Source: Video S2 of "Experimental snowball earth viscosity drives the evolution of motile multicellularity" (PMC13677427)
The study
The authors grow the green alga Chlamydomonas reinhardtii (wild-type strain CC-125 mt+, normally single-celled, cells about 10 µm across) for 30 days in a large circular dish with concentric rings of 1×, 2× and 4× relative viscosity, set with the polymer Ficoll 400. They test how raised viscosity, as proposed for Snowball Earth oceans, affects cell size, form and movement.

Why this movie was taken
To follow over time one individual descended from the 4× ring and then kept for over 70 generations in ordinary 1× viscosity medium. It is a single-panel greyscale time-lapse by light microscopy, with no fluorescent marker described. The frame interval, total duration and pixel size are not given, and no clock or scale bar is visible in the two frames checked. The file has 1741 frames but only about 300 distinct ones, so many are repeats.

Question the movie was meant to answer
What does this individual do over time, and if its cells divide, how are the resulting cells arranged and do they stay together or separate?

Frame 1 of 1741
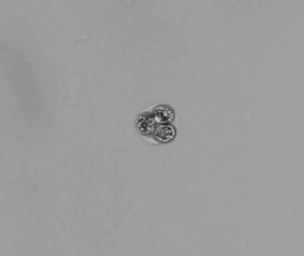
The individual starts as a small cluster: three granular, round cells pressed together inside what looks like a shared, thin envelope, visible as a faint outline bridging the gaps between them. This is probably the retained wall of the mother cell. A Chlamydomonas cell normally swims alone with two cilia, and one cup-shaped chloroplast fills much of its body. It grows many-fold through G1, then divides rapidly by multiple fission, giving 2, 4, 8 or more daughters inside the mother wall. In ordinary cultures the daughters make their own walls and cilia, then secrete a protease, sporangin, that digests the mother wall and frees them.

Division by powers of two makes three an unexpected number, so a fourth cell may lie hidden above or below in a tetrahedral packing, or one cell may have lagged in dividing. The coarse granularity inside each cell probably comes from the chloroplast, starch and vacuoles. No cilia are resolved, and one frame cannot show motility.

Because this lineage has spent over 70 generations back in 1× medium, a persistent cluster would suggest a trait outlasting the viscosity itself. The movie tests whether these cells hatch and scatter, or grow and divide again while still held together.

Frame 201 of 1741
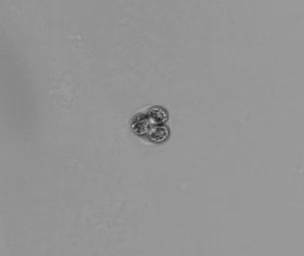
The cluster stays together over this interval: the same three cells remain pressed against each other, none has visibly divided or hatched, and neither the cells nor the group has clearly grown. The faint envelope still spans the gaps between them, so if it is the mother wall, it has not been visibly breached. That fits absent or delayed wall digestion, but without a time scale the cells could simply be in the ordinary wait before hatching.

The group also shows no swimming. Its small displacement matches that of nearby specks, so the whole field drifted and the cells were carried with it. Any cilia are either absent, trapped or not driving movement.

The subtle change is where the cells meet: a brighter patch has become clearer there, and the granular texture inside the cells has shifted. The cells may have settled or tilted slightly within the envelope, but a small focus change could do the same. A hidden fourth cell is neither confirmed nor excluded.

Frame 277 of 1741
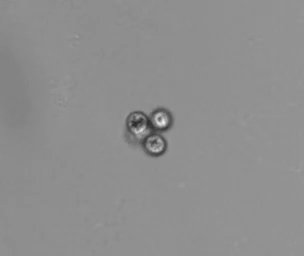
The daughters are loosening from their tight packing but not dispersing, which looks like the start of hatching, or at least a relaxation of whatever pressed them together. The three cells move apart quickly at first and become rounder, then almost stop, ending as separate spheres that still touch or nearly touch. The outline that bridged them is no longer distinct. If it was the mother wall, it has probably been partly digested by sporangin, or torn or stretched, freeing the cells to round up. A focus shift could also hide so thin a wall, but it would not explain the widened spacing.

What still holds them is unclear: wall remnants, sticky matrix, or simply no active cilia. None swims off. A blurred body now shows beside and beneath two of the cells, either a fourth daughter at another depth, supporting the tetrahedral arrangement, or collapsed wall. No cell has visibly divided or clearly grown.

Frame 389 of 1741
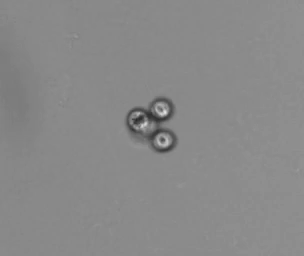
The cells are rearranging without dispersing: the group behaves like a flexible, tethered cluster. For most of the interval the daughters barely change places, then near the end two of them swing outward and a gap opens between them, while the third stays almost where it was. Nearby specks hardly move, so drift does not explain this.

The blurred body now lies more between the cells and appears to connect the lower one to the rest. Its shift along with its neighbours favours a fourth daughter at another depth, though a wall remnant remains possible. The lower cell's interior has also changed from granular to a ring around a dark spot, suggesting that it tilted or changed depth. Part of the widening may therefore be the group rolling in three dimensions rather than true separation.

Settling, a yielding wall or weak ciliary pushing could drive this, probably against a remaining wall or sticky matrix. No cell swims away, divides or clearly grows, so loosening has not yet become release.

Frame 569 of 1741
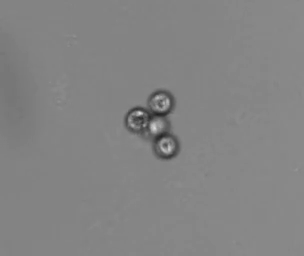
The cluster now reads as four daughters rather than three: the blurred body has come out from under its neighbour as a discrete, rounded, bright shape lodged between the other cells. A collapsed wall should look irregular, so this is most likely a fourth cell at another depth, its bright, smooth look coming from defocus. Four fits two rounds of division within one mother wall, making a lagging division unnecessary. Faint material beside it could still be wall remnant.

The daughters open out in fits and starts. The two outer cells part, draw back partway, then spread further at the end, while the central cell slides between them. This give and recoil suggests a flexible tether, probably matrix or softened wall, though the group rocking in depth would look similar. The tetrahedral packing may be flattening as cells settle or push weakly with cilia.

The three in-focus cells also widen slowly, by roughly 5% in the two outer ones and more in the third. The change is small and focus could contribute, but a rise in all three fits G1 growth while still attached. None swims off or divides, so the four still move as one group.

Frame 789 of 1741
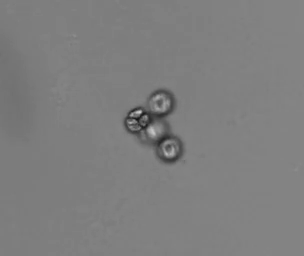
The cell on the outer flank of the cluster has divided by multiple fission while still attached to its neighbours. Its interior stays granular at first, while the group lurches once and partly settles back. A cleft then separates two lobes, and soon afterwards three compartments meet at a Y-shaped junction. The outline around them stays round and about the same size during the cuts, so this is cleavage without growth, probably inside the cell's own wall. Three visible compartments suggest two rapid rounds, with a fourth daughter hidden beneath or one half still undivided. In other Chlamydomonas work, microtubules beside the nuclei guide each furrow, and the chloroplast is split too.

The two other in-focus cells show no clefts, and the blurred one cannot be judged, so division is not synchronous across the group. The lower cell edges slightly outward, but none leaves.

Growth came before the first cleft. The flank cell had widened by roughly a fifth since the cluster opened out, and its two in-focus neighbours also widen a few per cent here. The four were therefore probably daughters that have gone through a new G1 while attached, each able to act as a mother. Their attachment has outlasted the start of another division, which argues against a brief pre-hatching pause.

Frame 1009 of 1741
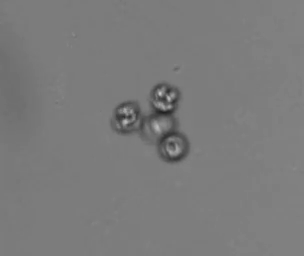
A second cell in the cluster, the upper one, now divides while still attached. Its granular interior first loses its central ring, then a single cleft crosses it, and soon three lobes show inside a nearly unchanged round outline. This repeats the first cell's sequence, supporting two rapid rounds of cleavage with a fourth daughter probably hidden. The lower cell remains undivided and keeps growing, widening by about a tenth, though defocus may exaggerate this; the blurred cell cannot be judged. The cells therefore enter division one by one. In synchronised cultures, Commitment to divide comes in mid-G1, at about twice birth size, and cleavage follows hours later (PMC4841777), so sisters could differ in when they passed that point.

The first divided cell keeps its sharp compartments for most of the interval, then changes abruptly: its outline becomes rounder and somewhat larger, its daughters overlap, and the whole packet shifts outward. Its wall may have yielded, letting the daughters rearrange, though rolling or a change in depth could contribute. No daughter escapes. Faint material still lies between this packet and the central cell, possibly wall or matrix, so the cluster is becoming a group of daughter packets rather than dispersing.

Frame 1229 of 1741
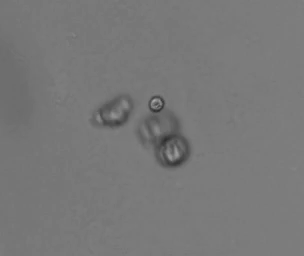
The cluster is now partly dispersing: the upper packet hatches abruptly, although it divided after the flank cell. It stays intact at first, then stretches out until only two bodies remain at its site. One daughter is next seen well away and soon leaves view. The other, elongated, stays beside the flank packet for much of the interval, then vanishes between one image and the next. Rapid wall breakdown, probably by sporangin, followed by ciliary swimming would explain this, though no cilia are resolved. One daughter's long stay shows that release and departure can be separate steps, perhaps because it still adhered or had not begun to swim. This corrects my earlier reading that the cluster was becoming a group of packets rather than dispersing.

The flank packet loosens more slowly. Its daughters bulge into about four lobes, supporting two rounds of cleavage, and it separates from the central cell as a unit. By the end it is narrower and elongated, so it has rolled or lost a daughter. The small round cell now near the central one could be that daughter or a returning swimmer.

The lower cell's central ring gives way to bars and a cleft-like line, and the blurred cell looks lobed, so both may be dividing. They remain together: attachment delays separation here without preventing it.

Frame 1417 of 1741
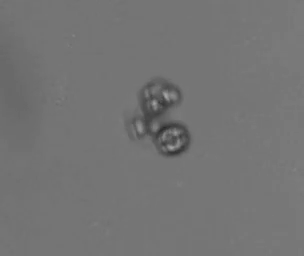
The flank packet behaves as a cohesive unit: its daughters tumble and travel together, and it comes back to the rest of the cluster instead of scattering. It first shows at least three lobes, then turns end-on, swings round, and settles beside the central cell's position, still three-lobed. Its narrow profile in my last note was therefore probably rolling, not the loss of a daughter. The lower cell barely moves, so drift cannot explain this. Weak, uncoordinated ciliary beating or a pull from an unseen matrix tether could, and the daughters are presumably still held by wall or matrix.

The small round cell blurs into a faint two-lobed shape and is then lost as the packet swings past, having left or joined it.

The blurred central cell first shows several elongated lobes inside a large round outline, which supports division there. About midway through the interval that outline darkens, smears and is lost, leaving smaller bright bodies and a dark strand toward the lower cell. It has probably divided and begun to open, though a depth change is possible. The lower cell's bars give way to a granular ring, which weakens my suggestion that it was dividing; it more likely turned.

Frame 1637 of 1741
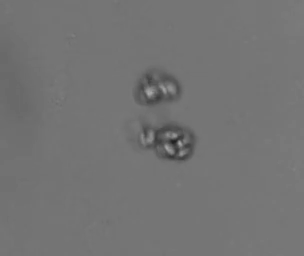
The lower cell, the last of the in-focus founders to divide, now goes through multiple fission while still touching its neighbour. Its granular ring gives way to one cleft across the cell, then one half is partitioned to leave three lobes, and finally the outer lobe splits, giving at least four compartments. This stepwise order supports two successive, slightly staggered rounds of cleavage. The outline stays nearly round during the first cuts, then bulges and notches as the daughters round up, probably within a yielding mother wall. My last note was too quick to doubt that this cell was preparing to divide.

The flank packet stays together, shifting its lobes but releasing no daughter, while the dark strand toward the lower cell thins and is lost and a gap opens. A two-lobed remnant stays against the lower cell, beside a faint curved outline that may be the blurred cell's emptied wall. Division thus continues as links between packets fail, while sisters within each packet remain together longer.

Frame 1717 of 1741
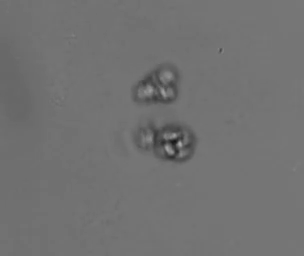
The flank packet is reshuffling its daughters without releasing them. They keep their places at first, then the packet quickly narrows to a short row of lobes. A daughter next appears, blurred, on the side away from the lower packet and sharpens into a distinct round cell, leaving three visible lobes in a triangle. Because it comes into focus gradually, the packet has probably rolled and brought up a sister from another depth, rather than divided again. The nearly straight edge between two lobes could be softened mother wall stretched over them, though matrix would also hold them. Weak ciliary beating may drive the turning, but no cilia are resolved.

The lower packet keeps its four or more compartments in place within a nearly constant outline, so cleavage has probably paused. In ordinary cultures, daughters assemble walls and cilia at this stage before hatching.

The faint curved outline moves away from the two-lobed remnant, which stays against the lower packet but blurs. That fits an emptied wall drifting off, though its origin remains uncertain.

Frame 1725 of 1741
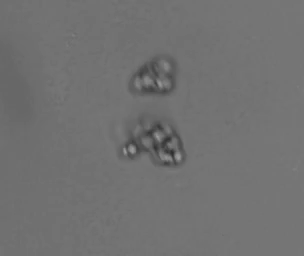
The lower packet abruptly loosens, probably as its mother wall yields. Its compact, nearly round form becomes a longer, angular group, with daughters spread apart and their outlines bulging separately. A smooth edge still runs along the outer side of several lobes, so stretched wall or matrix probably still holds them. This repeats the flank packet's earlier change from round to lobed and suggests that wall softening, rather than growth, lets the daughters rearrange. Rolling could contribute. More than four lobes now show, which could mean a third round of cleavage, but the neighbouring two-lobed remnant may be overlapping the packet.

A small, bright pair of bodies now sits beyond the packet, with a rounded lobe between them. It may be the remnant swung outward into focus, or a displaced daughter; neither has swum away.

The flank packet edges farther from the lower one while keeping its triangular arrangement. A second bright body in one corner may be its fourth daughter, or internal structure.

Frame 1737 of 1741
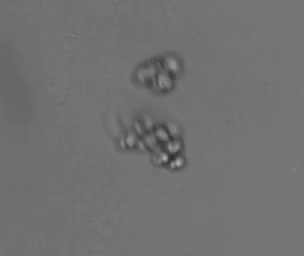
The lower packet opens from a wall-bound mass into a loose, branching chain, the clearest step yet toward hatching, yet its daughters still touch. At its outer end, the smooth edge that ran over several lobes has given way to separately rounded cells with notches between them, so the mother wall has probably been breached or digested there. Remnants or matrix may hold the daughters, and none swims off. Some contain paired bright spots, which could be internal granules or another cleavage.

The bright pair now lies against a bridge of small lobes reaching the packet, favouring a still-linked remnant over an escaping daughter. Faint, sleeve-like outlines beyond it could be an emptied wall; if so, my suggestion that the wall had drifted off was premature.

The flank packet loses its straight edge as one daughter bulges outward, consistent with rolling or a yielding envelope, but stays together. All this occurs early; the later stillness may only reflect repeated images.

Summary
The cluster behaves as sister cells that grow, cleave by multiple fission inside their own walls and separate incompletely. Times are frame numbers only, since many frames repeat. Three cells, pressed into a shared outline (frame 1), loosen into touching spheres by 277 and swing like a tethered group by 389. A fourth is recognisable by 569. The in-focus cells grow while attached: the lower one, the longest undivided, widens by about a quarter to a third between 277 and 1400, roughly a doubling of volume, although defocus may exaggerate this. The flank cell divides by 789 and the upper cell by 1009, both within nearly round outlines. The upper packet breaks open between 1048 and 1075; one daughter soon leaves view, while another stays beside the flank packet until about 1150. The blurred central cell shows lobes, then loses its outline at about 1330–1357, so it probably divided and opened too. The flank packet instead tumbles as a unit, rejoins the group by 1417, then separates from the lower packet by about 1600. The lower cell reaches at least four compartments by 1637 and opens into a touching, branching chain by 1737.

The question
The movie answers partly. This individual divides by asynchronous multiple fission, giving compact packets of at least three or four visible daughters (frames 789, 1009, 1637). Founders stay together into the next round of division, in a probably tetrahedral cluster that flattens (1, 389, 1009). Then fates differ: the upper packet disperses (1075, 1150), the flank packet holds together but leaves the lower one (1600, 1737), and the lower packet loosens without scattering (1737). Attachment is therefore prolonged, not permanent. Exact daughter numbers, the adhesive material and the last packets' final fate stay unresolved. One individual without a control cannot show that past viscosity caused this.

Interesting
1. Sister cells divide far apart: flank by 789, upper by 1009, lower by 1637. The lower cell, last to divide, was also the widest at division, by roughly 15–25%, and its packet later shows more than four lobes. That fits other work in which mother size sets the number of divisions (PMC4841777), though an overlapping remnant clouds the count. Sisters may have inherited different sizes or reached Commitment separately. The order is clear, the cause uncertain. Timestamped lineage imaging with size measurements, alongside ancestral controls, would test this.

2. Hatching does not follow division order: the upper packet breaks open by 1075, while the earlier-divided flank packet still coheres at 1737. Wall digestion, ciliary assembly or matrix stickiness may vary between sisters. A mutant whose daughters lack cilia inside the mother wall also hatches poorly, perhaps because cilia release sporangin (PMC5607191). I am fairly sure of the order, not the mechanism. Sporangin and cilia reporters, or adding active hatching enzyme, would separate these.

3. Sisters within the flank packet outlast its link to the group, and faint sleeve-like outlines appear beside the lower packet (1737). Within-packet cohesion may depend on mother wall, and between-packet links on older wall or matrix. This is tentative, because defocus blurs thin structures. Wall and matrix stains with three-dimensional imaging, then selective enzymatic digestion, would test it.

